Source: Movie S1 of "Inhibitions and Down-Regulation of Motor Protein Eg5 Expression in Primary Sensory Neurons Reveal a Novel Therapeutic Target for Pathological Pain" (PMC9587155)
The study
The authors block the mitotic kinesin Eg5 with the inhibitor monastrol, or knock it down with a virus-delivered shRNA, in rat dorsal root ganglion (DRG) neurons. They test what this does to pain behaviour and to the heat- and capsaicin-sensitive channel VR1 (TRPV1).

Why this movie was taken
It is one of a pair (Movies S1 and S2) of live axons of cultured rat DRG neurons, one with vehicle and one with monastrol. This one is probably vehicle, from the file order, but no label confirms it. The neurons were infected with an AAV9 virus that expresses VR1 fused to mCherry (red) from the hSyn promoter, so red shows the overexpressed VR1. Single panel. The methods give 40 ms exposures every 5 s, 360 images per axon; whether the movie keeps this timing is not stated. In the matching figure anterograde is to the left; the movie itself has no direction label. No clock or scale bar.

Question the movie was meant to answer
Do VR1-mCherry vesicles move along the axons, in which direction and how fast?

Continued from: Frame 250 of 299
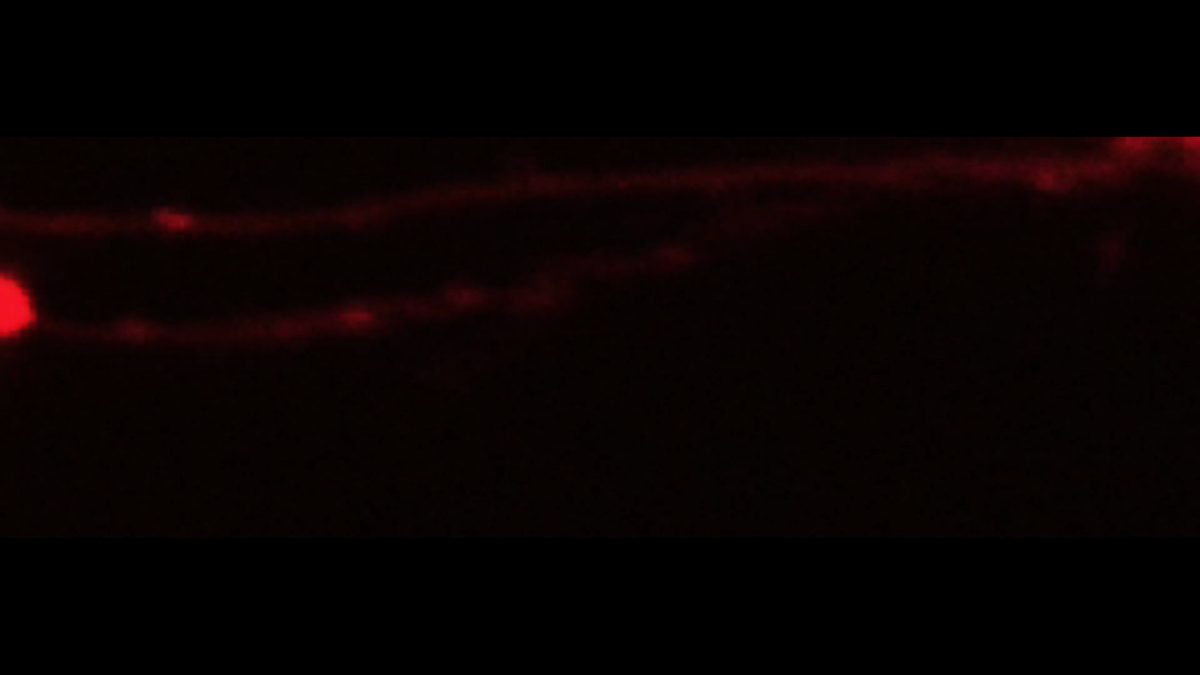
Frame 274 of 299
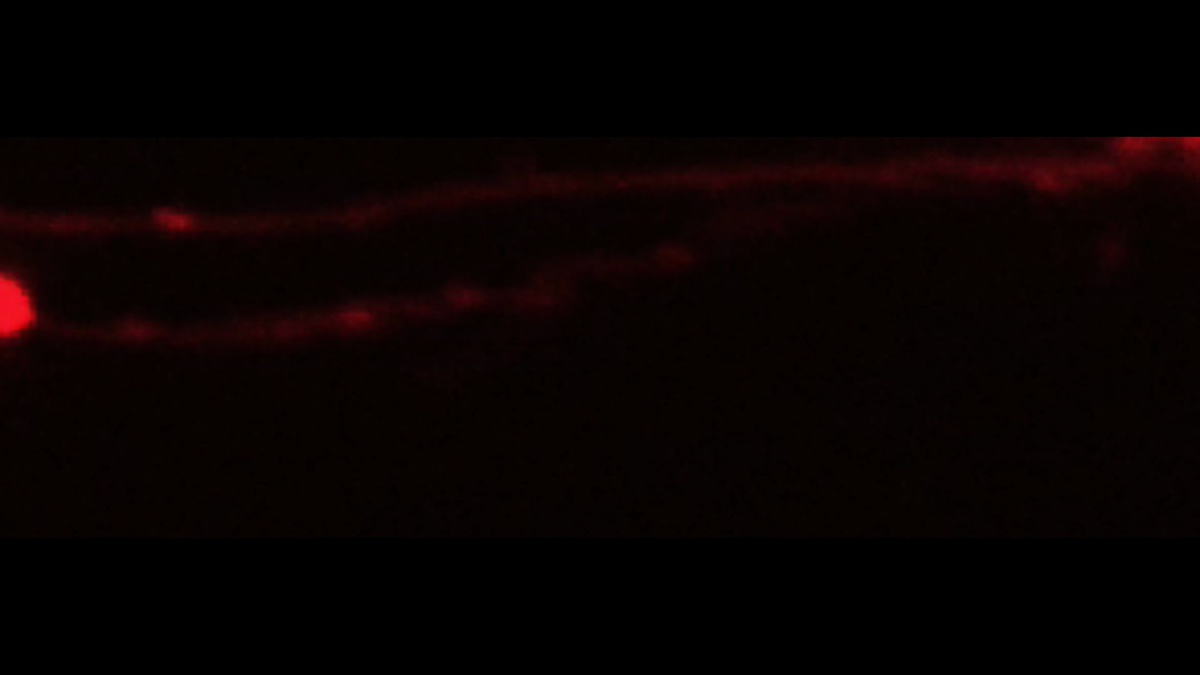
The VR1 cargo makes no visible progress here. The cluster in the smoother axon keeps its position and two-part outline, with the dimmer end leading, and the faint VR1 stretch ahead of it, the beaded axon's patches and the large store also stay put. The dim signal between them repeats apart from flicker, so this is probably another held image. It can't show whether the cluster's motors have paused, or whether its dim leading end is stretching or separating.

Which motor drives the run remains open. "Outward" means away from the convergence, and kinesin is the natural choice only if the figure's orientation applies, which this movie does not confirm. If the soma lies on the side the cluster is heading for, the same run would be retrograde and dynein-driven. The one-way advance shows that one motor type dominates on this carrier, but not which one.

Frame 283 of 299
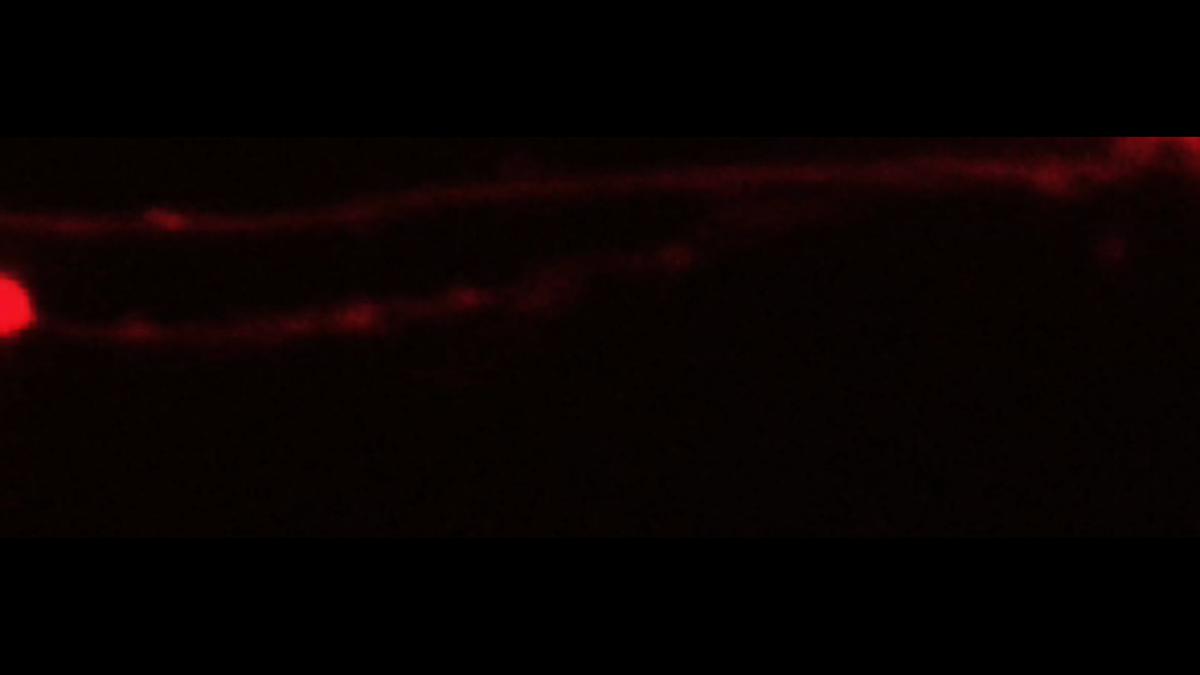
The VR1 cluster in the smoother axon has almost stalled. Between frames 274 and 275 it shifts away from the convergence by about a fifth of its own length, compared with one to two and a half lengths in earlier steps, then holds its place. The images did change, as the beaded axon's patches alter their outlines together, so if images are equally spaced this is a real slowdown. The small shift itself is probably real too, because every fixed deposit drifts slightly the other way; it makes an eleventh, very short advance.

The dim leading end remains attached and keeps its distance from the brighter part, arguing against vesicles separating and favouring one elongated organelle or linked vesicles. The faint VR1 stretch ahead also stays put, and the cluster stops short of it, so collision is unlikely to explain the slowing. Its motors have probably detached, met opposition or been tethered; a brief reversal between images could also cancel a longer run. The cluster is about a quarter dimmer while the retained deposits keep their brightness, so it may have changed depth within the axon or lost some VR1.

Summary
DRG neurons load VR1 into membrane carriers, and kinesins or dynein carry these along axonal microtubules. Here one bright VR1-mCherry cluster crosses roughly 60% of the smoother axon's visible length, always away from the convergence. The pattern refreshes every 25 frames, so the movie holds only twelve distinct images, and the stillness between them is probably playback. The cluster advances at every refresh from frame 25 to frame 250, ten in a row. Steps are roughly one to two and a half of its own lengths, short into the bend (frame 150) and longest beyond it (frame 200). At frame 275 it nearly stalls, moving only about a fifth of its length. The broad deposit nearest the convergence never travels, and a small patch at the contact point is there before the cluster arrives and after it leaves. The beaded axon's patches keep their spacing, favouring varicosities or docked cargo, except that one broadens and shifts toward its brighter neighbour from about frame 150. The large VR1 store shows no clear exchange; its apparent growth is mostly field drift.

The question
This movie answers it partly. VR1-mCherry cargo does move: frames 1, 75, 150, 216 and 283 show successive positions of what is probably one cluster, while neighbouring deposits stay nearly fixed. Its direction within the axon is clear, away from the convergence, with no visible reversal. That is anterograde if the matching figure's orientation applies; if the soma lies the other way, it is retrograde and dynein-driven. Speed can't be given in micrometres per second without a scale bar or confirmed interval. Averaged over the refreshes, it is nearly one and a half cluster lengths per image. For comparison, vesicles carrying another channel, NaV1.8, move along DRG axons at about 0.8 micrometres per second (PMC9970094). The companion movie, also unlabelled, shows several VR1 carriers, with large ones moving one way and apparently at least one smaller one the other, so a single direction is not a rule for VR1 cargo. One cluster here says nothing about Eg5.

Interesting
First, mobile and retained VR1 coexist, even within the smoother axon. Retained deposits could be local reserves, varicosities or overexpression aggregates. I am fairly confident they are retained, but not of what they are. Photobleaching single deposits, with a membrane dye and endogenously tagged VR1, would separate these.

Second, the cluster's pace varies, shortening into the bend, rising beyond it and almost stopping at the end. Microtubule organisation or opposing motors could cause this, but my confidence is low from one cargo and sparse images. Faster imaging with labelled microtubules, in straight and bent axons, would test it.

Third, the carrier holds together for its whole route, with a two-part outline in several images and, at the end, a dim leading end that keeps its spacing. It brightens where it meets a fainter patch at frame 225, possibly by joining it, but its brightness varies elsewhere too. It could be one elongated endosome or lysosome, or linked vesicles. I am moderately confident that it travels as a unit and unsure of its identity. Rab7, LAMP1 and secretory-vesicle markers, imaged live at higher resolution, would identify it and help distinguish outgoing from returning cargo.

